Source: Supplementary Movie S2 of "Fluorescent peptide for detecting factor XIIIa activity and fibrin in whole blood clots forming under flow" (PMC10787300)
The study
The authors test a fluorescent peptide derived from α2-antiplasmin, containing the glutamine used as a substrate by the clotting transglutaminase factor XIIIa, as a possible reporter during clotting. Most experiments use human blood in microfluidic channels.

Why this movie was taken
It is the in vivo test. A cremaster muscle arteriole of an anaesthetised male C57Bl/6 mouse is injured with a laser and filmed by spinning-disk confocal intravital microscopy (20× water objective). The mouse was infused with the peptide and with labelled antibodies to platelets (CD41) and fibrin. Single panel: fluorescence overlaid on grey bright-field. Per the supplement, platelets are red, fibrin blue and peptide green; overlap of blue and green would look cyan, and of all three white. The paper's still figure uses other colours (fibrin green, peptide cyan), so the blue/green assignment is not fully certain. Printed clock (h:min:s) runs from 0:00:00 to about 0:03:57. Scale bar 20 µm.

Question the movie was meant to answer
Where and when do the platelet, fibrin and peptide signals appear after the injury, and how are they arranged relative to one another?

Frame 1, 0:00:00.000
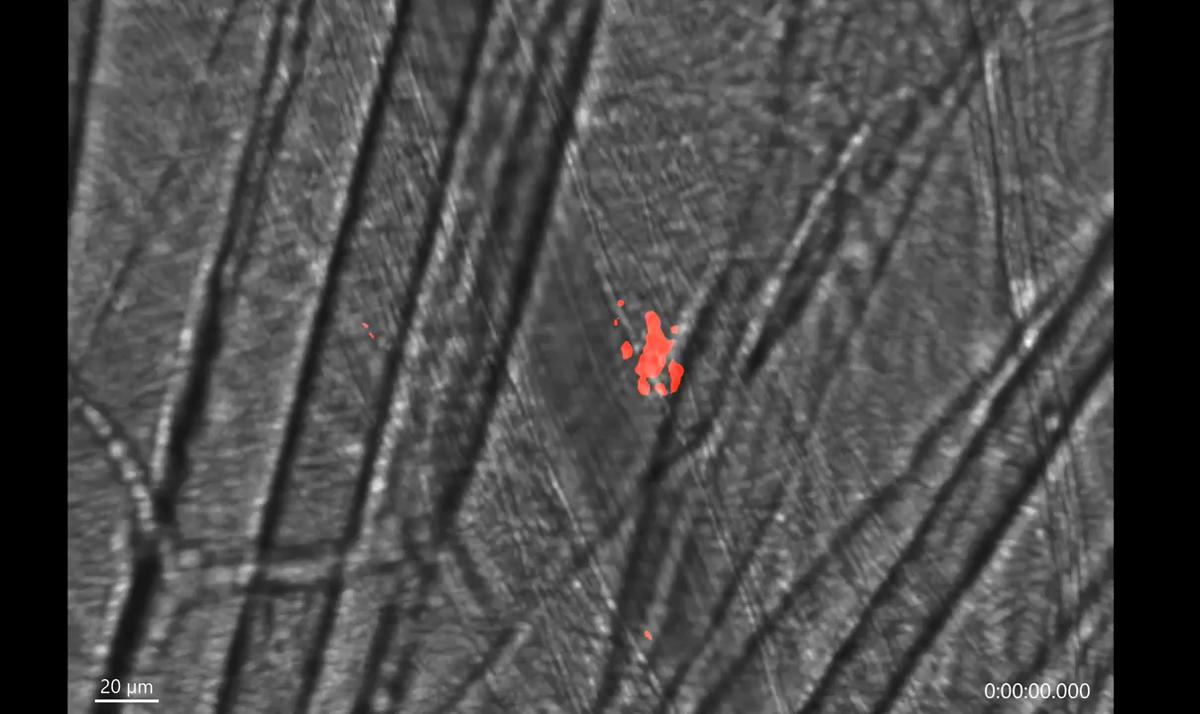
Platelets have already gathered at one site in this cremaster arteriole, so haemostasis is under way as the clock starts. CD41-labelled platelets form an irregular aggregate roughly 25 µm long, with smaller clumps around it, apparently along the edge of the smooth band that is probably the vessel lumen, between striated muscle fibres. Elsewhere only a few specks carry the label, so this is local capture, presumably at the laser injury. The injury itself is not seen; recording probably began just after it, though an earlier lesion cannot be excluded.

Normally, intact endothelium keeps flowing platelets quiescent. Work in other laser-injury studies shows that damage activates endothelium and exposes tissue factor; the resulting thrombin activates platelets, cleaves fibrinogen into fibrin and activates factor XIII. Factor XIIIa then crosslinks fibrin and joins α2-antiplasmin to it through a glutamine, protecting the clot from plasmin. The infused peptide carries that glutamine, so its retention would suggest XIIIa activity, although trapping or non-covalent binding could also hold it.

Neither fibrin nor peptide is detectable above the display threshold yet. The experiment will show whether the peptide appears with fibrin, with platelets or separately from both.

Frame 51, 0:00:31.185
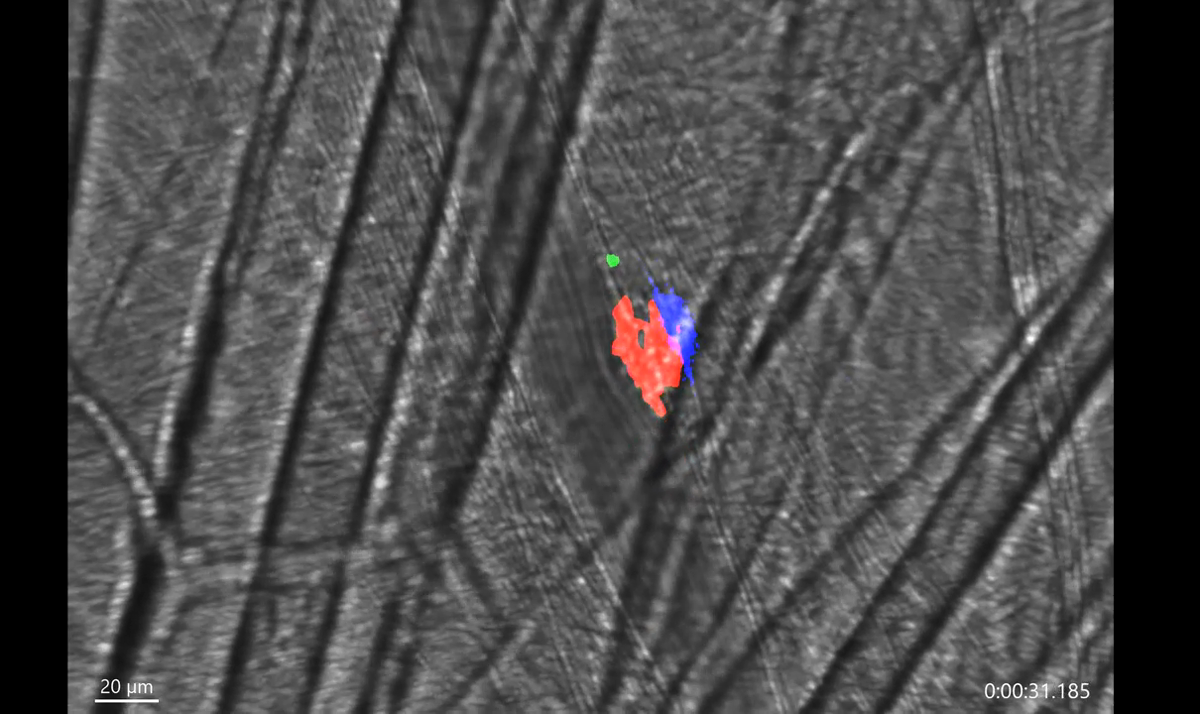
Platelets build the plug faster than it can hold together, while fibrin begins to form beside it. The aggregate more than triples in projected area during the first 11 s, and by about 18 s it carries a lobe roughly 30 µm long on a thin neck, about 65 µm in all. At the next image, some 2 s later, the lobe is gone with about a third of the platelet area, so it probably broke off under flow. A shorter tail regrows and vanishes as abruptly between about 27 and 29 s, leaving the aggregate about 40 µm long. Shedding is normal in this injury model (PMC6899896); platelet contacts without fibrin are probably weak.

Fibrin is first detectable by about 17 s and enlarges along the flank facing away from the presumed lumen, overlapping platelets only at their border. In other laser-injury work the injured endothelium itself becomes procoagulant, and fibrin forms on the wall independently of platelets (PMC10231982), while flow would dilute thrombin on the luminal side. That probably explains this polarity, though projection could hide some overlap.

The peptide appears from about 24 s as one spot that grows to roughly 4 µm near the vessel edge, some 10 µm from the main deposits. Lying apart from detectable fibrin, it gives no evidence yet of XIIIa crosslinking; binding to a damaged cell or a trapped particle is possible. These readings assume the supplement's channel assignment.

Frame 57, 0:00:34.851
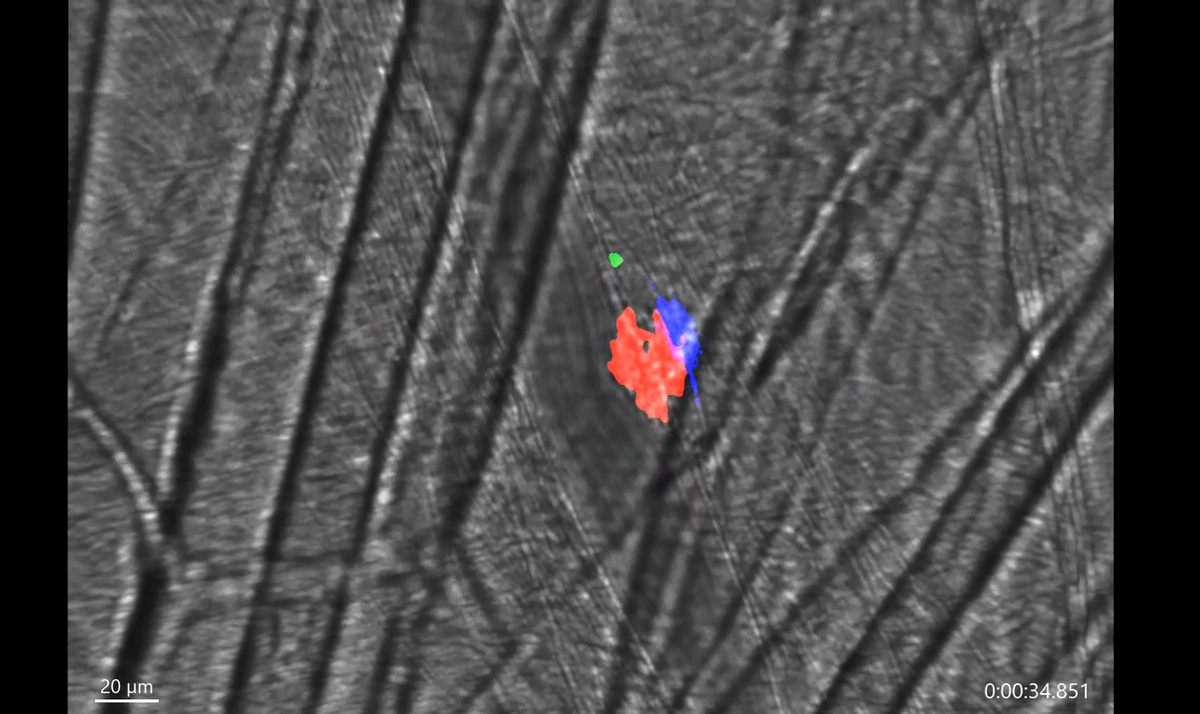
Platelets are again being recruited, now more slowly than at the start and without losing a tail. The aggregate stays just under 40 µm long, but its projected area rises by about 14% in under 4 s, roughly half the initial rate. It broadens toward the presumed lumen, its narrow end fills out into a blunt one, and its internal gap shrinks. Capture of flowing platelets probably supplies most of this, with some repacking of neighbours. Contraction cannot be judged, since the outline is growing and the surrounding muscle shifts by a few micrometres.

Fibrin keeps its place on the wall-side flank with little change in area. Its lower end seems to lengthen by a few micrometres as a thin strip along the vessel edge, and its overlap with platelets forms a more continuous seam. This fits continued thrombin activity near the wall, but antibody signal rising past threshold could look the same.

The peptide remains a single separate spot, undetected within the fibrin, so XIIIa-dependent incorporation there is still unsupported.

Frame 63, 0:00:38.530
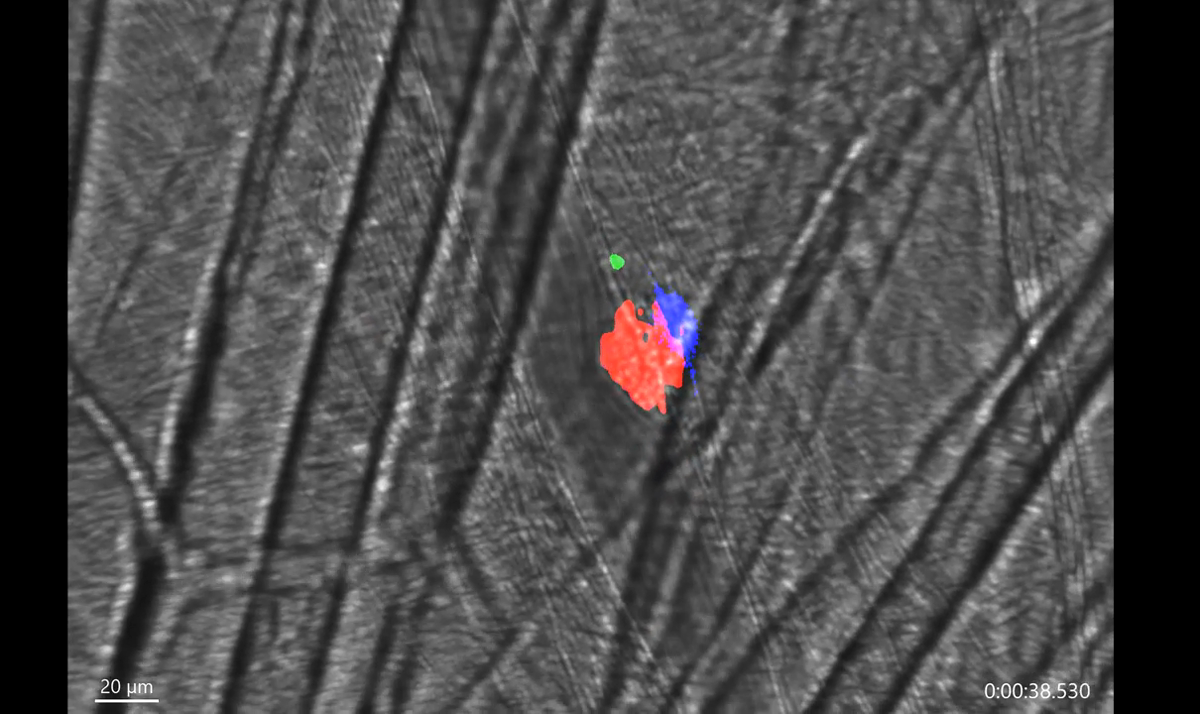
Platelets keep accumulating at a steady rate, and the plug rounds as it grows. Its projected area rises by about another tenth while its length stays the same: over two successive steps it bulges about 1–3 µm further toward the presumed lumen, and its notched lower margin fills in. A small CD41-positive patch also appears in the notch beside fibrin and persists. Capture from flow best explains growth without elongation, although neighbouring platelets may also repack into the gaps.

Fibrin shows no clear net growth. Its main deposit and the platelet–fibrin seam remain on the wall-side flank, while the strip below them thins and breaks into specks. That weakens my earlier reading of this strip as new fibrin extension: it was probably signal hovering near the display threshold, though local loss is possible.

The peptide is still one compact spot outside both deposits, with no detectable overlap. Its distance from the clot varies by a few micrometres as the tissue moves, possibly because the channels are captured at different moments, so this is not evidence of migration.

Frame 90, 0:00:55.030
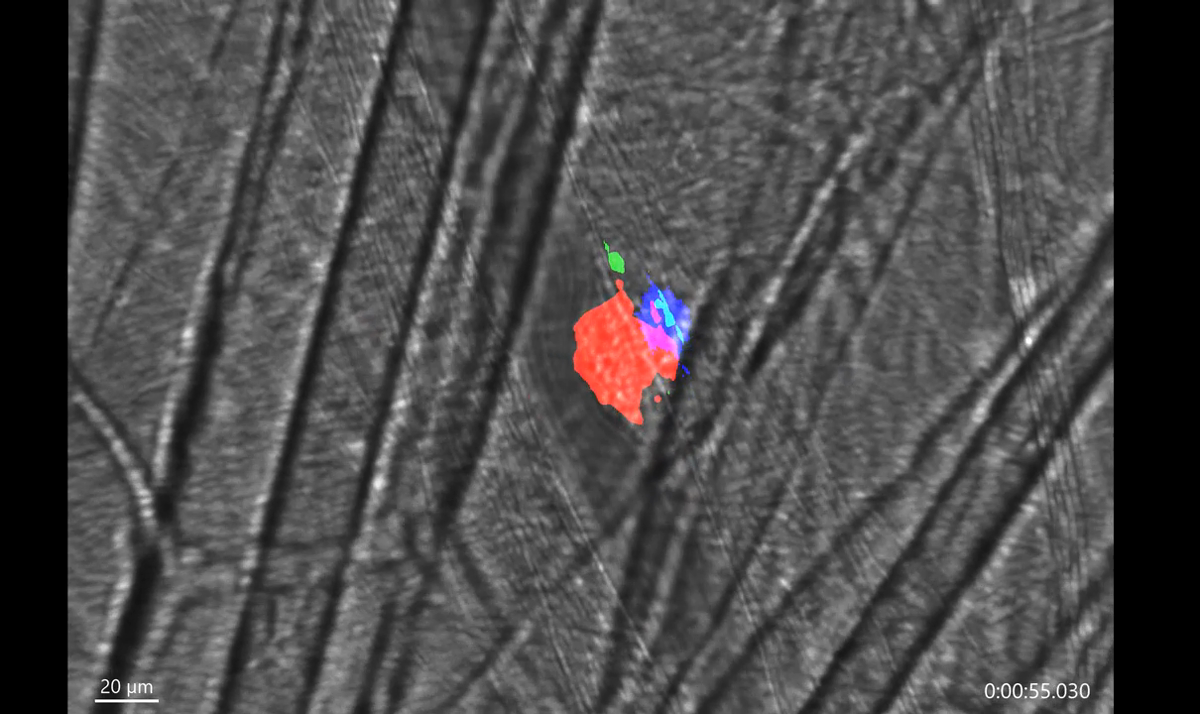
The peptide is now accumulating inside the fibrin, the first pattern compatible with factor XIIIa activity. A first speck of peptide–fibrin overlap appears by about 40 s, over 20 s after fibrin became detectable; more follow, persist, and merge by 55 s into an elongated patch beside the platelet–fibrin seam. They cover only part of the fibrin and spare the platelet mass. Fibrin is known to speed thrombin's activation of factor XIII, so a lag is expected if XIIIa is attaching the peptide's glutamine to fibrin lysines. Trapping, slow rise past threshold or spectral bleed-through remain possible.

Platelets continue their steady net growth: projected area rises by about 40%, the internal gap closes by about 46 s, and the aggregate extends roughly 8 µm further into the presumed lumen, probably by capturing flowing platelets. Fibrin stays on the wall side and enlarges by about a quarter, and its overlap with platelets broadens.

The separate peptide spot persists, enlarges, and finally elongates along the vessel edge to about 7 µm, still without detectable fibrin, so not all peptide retention follows fibrin.

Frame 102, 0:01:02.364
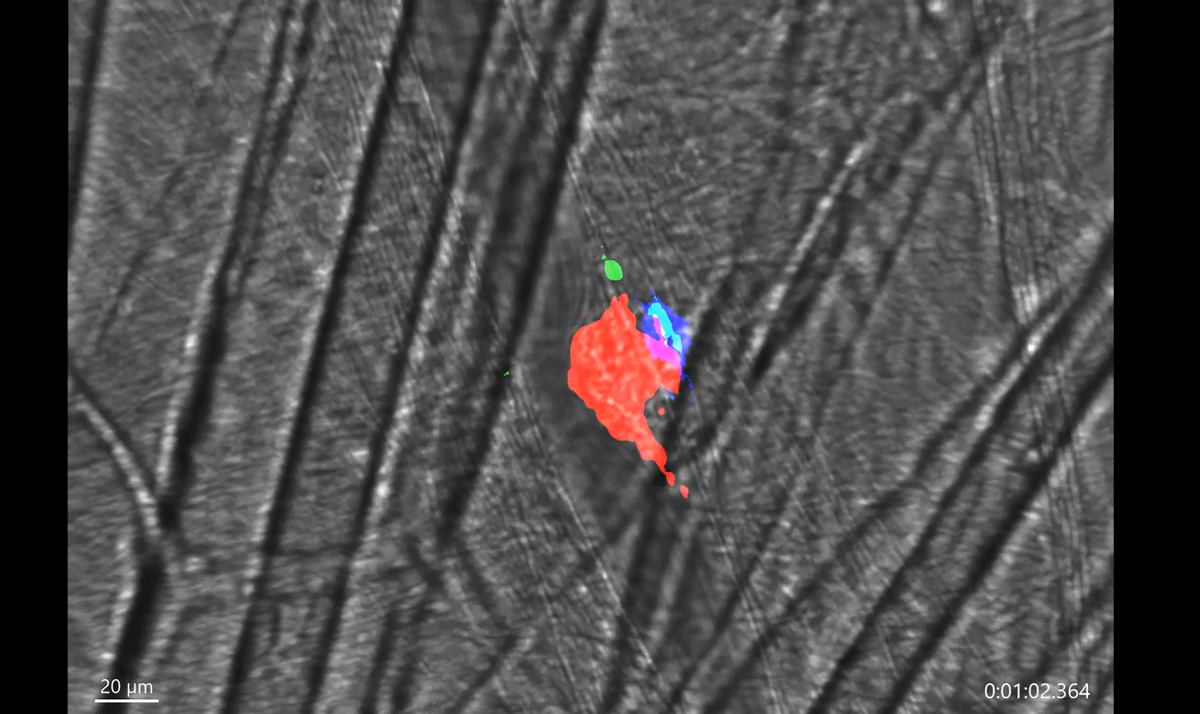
Platelets accumulate quickly and build a tail along the vessel. Between about 57 and 62 s the aggregate's lower end draws out by roughly 15 µm into a tapering strand tipped by small separate clumps, while the bulk also edges a few micrometres nearer the opposite wall; platelet area rises by over a quarter between 55 and 62 s. Flow probably shapes the tail, with loosely attached platelets stretching or rolling downstream and new ones joining them. Flow direction is only inferred from the taper, and the clumps could be either arriving or breaking away.

The peptide keeps accumulating in existing fibrin: its patch brightens and lengthens along the wall-side deposit, and by about 58 s its inner edge includes small spots shared with platelets. Fibrin itself does not clearly expand, so peptide retention lags behind fibrin formation, as XIIIa attachment would predict, though slow trapping still fits. The growing platelet tail lacks detectable peptide or fibrin, arguing against general binding to platelets.

The separate peptide spot keeps its elongated shape, about 7 µm long, with a faint point along the vessel edge. A tiny peptide speck on the opposite vessel edge also lacks clear fibrin.

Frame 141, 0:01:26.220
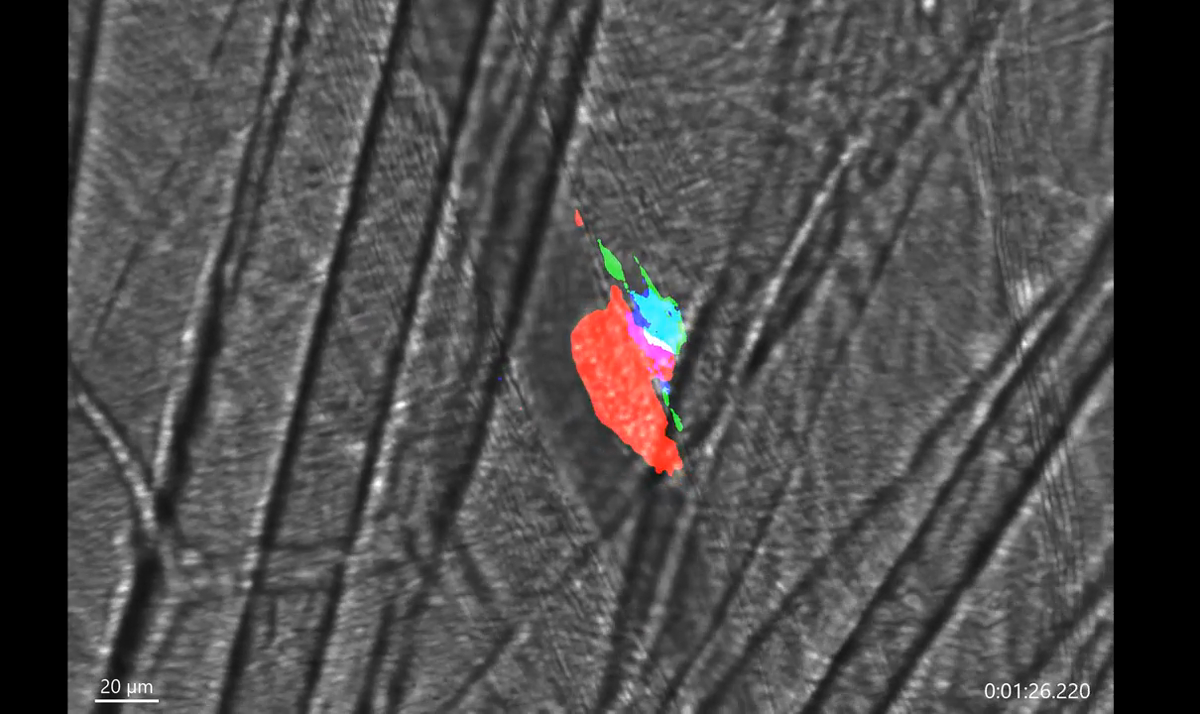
The peptide now fills most of the platelet-free fibrin, as expected if factor XIIIa keeps attaching its glutamine to an established network. Fibrin area steps up by about 30% between 62 and 73 s, partly perhaps because a focus shift reveals more of it, then stays level while peptide overlap comes to dominate the wall-side deposit. A thin band shared with platelets marks the seam, and most of the platelet mass remains free of peptide. Progressive trapping or threshold effects still fit.

Peptide also spreads beyond detectable fibrin, as thin strands along the vessel edge above and below the deposit. The separate spot lengthens further into a spindle over 10 µm long. Wall matrix or damaged endothelium may retain peptide, perhaps through XIIIa or tissue transglutaminase, but sparse fibrin could be missed.

The platelet tail is lost by about 66 s, so it was unstable. After all signals shrink briefly near 70 s, during the focus shift, platelets go on accumulating and reach their largest area so far at about 79 s, narrowing the lumen without closing it. From about 81 s the aggregate becomes slimmer and longer, with a smooth lumen-facing edge and tapered tip, and by 86 s it has lost about 15% of its area, probably through flow-driven reshaping and shedding.

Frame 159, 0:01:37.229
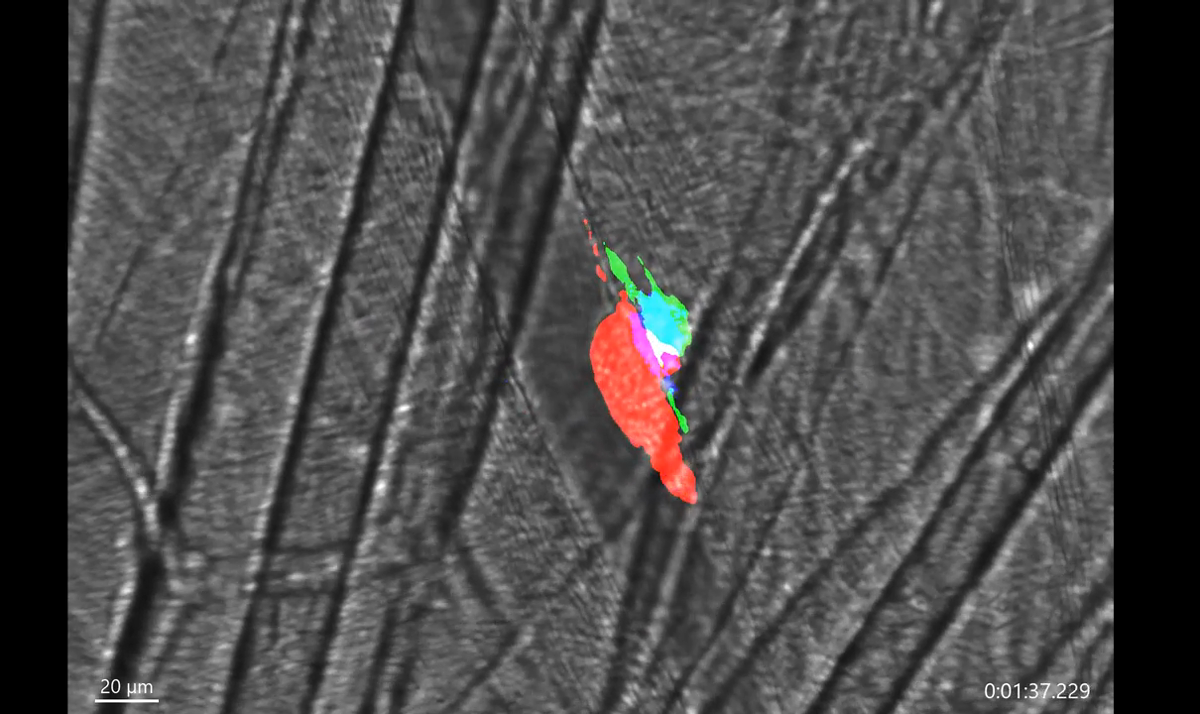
The peptide is taking up the last peptide-free fibrin in the main deposit while total fibrin barely grows, so retention still trails fibrin formation, as ongoing XIIIa attachment would predict. By about 97 s little fibrin-only signal remains at the deposit's upper end. There the platelet–fibrin seam extends upward and the peptide spreads wallward of it; from about 95 s the three-way overlap also reaches into the seam's lower lobe. The once separate peptide spindle is now almost joined to the deposit by a peptide strand, and the lower strand thickens along the wall, its upper end overlapping a small neck of fibrin from about 92 s. Most of both strands still lacks detectable fibrin, so wall binding or sub-threshold fibrin remains plausible. On the opposite vessel edge a fibrin speck is detected alone until about 95 s.

Platelets remain dynamic where fibrin is absent. Their tail sheds or retracts its tip by about 92 s, then regrows by roughly 10 µm as a lobed extension by 97 s, while the main mass slims slightly. That fits cycles of loose attachment, stretching and loss under flow, with repacking. Small platelet clumps also line up along the vessel edge beyond the aggregate's other end, probably newly captured or passing, though focus drift could reveal them.

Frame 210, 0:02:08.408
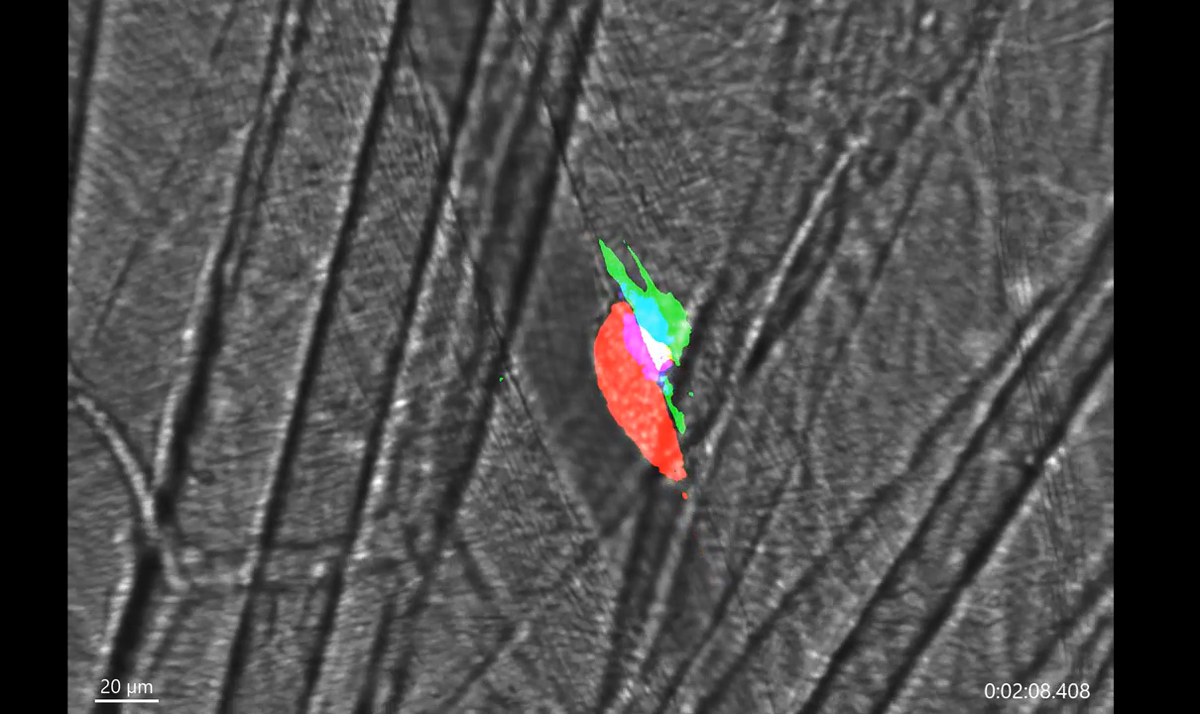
Platelets shed their tail, leaving a smoother, compact plug. The terminal lobe separates by about 101 s, and a string of fragments lies farther along the vessel by 106 s. This strengthens the inferred flow direction and supports tail loss by detachment. Weak platelet–platelet contacts, with no detectable fibrin reinforcement, probably yield to shear. Later tip fragments are small, and the clumps at the aggregate's other end have disappeared by about 117 s, so any capture there was transient.

The peptide covers more of the fibrin neck below the main deposit from about 108 s, and its upper spindle is now joined to the deposit. A rim of peptide without detectable fibrin also builds along the wall-side flank and persists from about 108 s, while the platelet–fibrin seam keeps about the same width. Peptide retained on wall matrix or on fibrin below detection could explain this lasting rim. At 128 s fibrin signal drops in one step and the rim looks wider; focus or channel offset could produce that, so fibrinolysis cannot be inferred. The brief loss of the peptide strands near 106 s accompanies a focus shift.

On the opposite vessel edge a fibrin speck is detected intermittently from about 110 s, where no peptide is seen until 128 s.

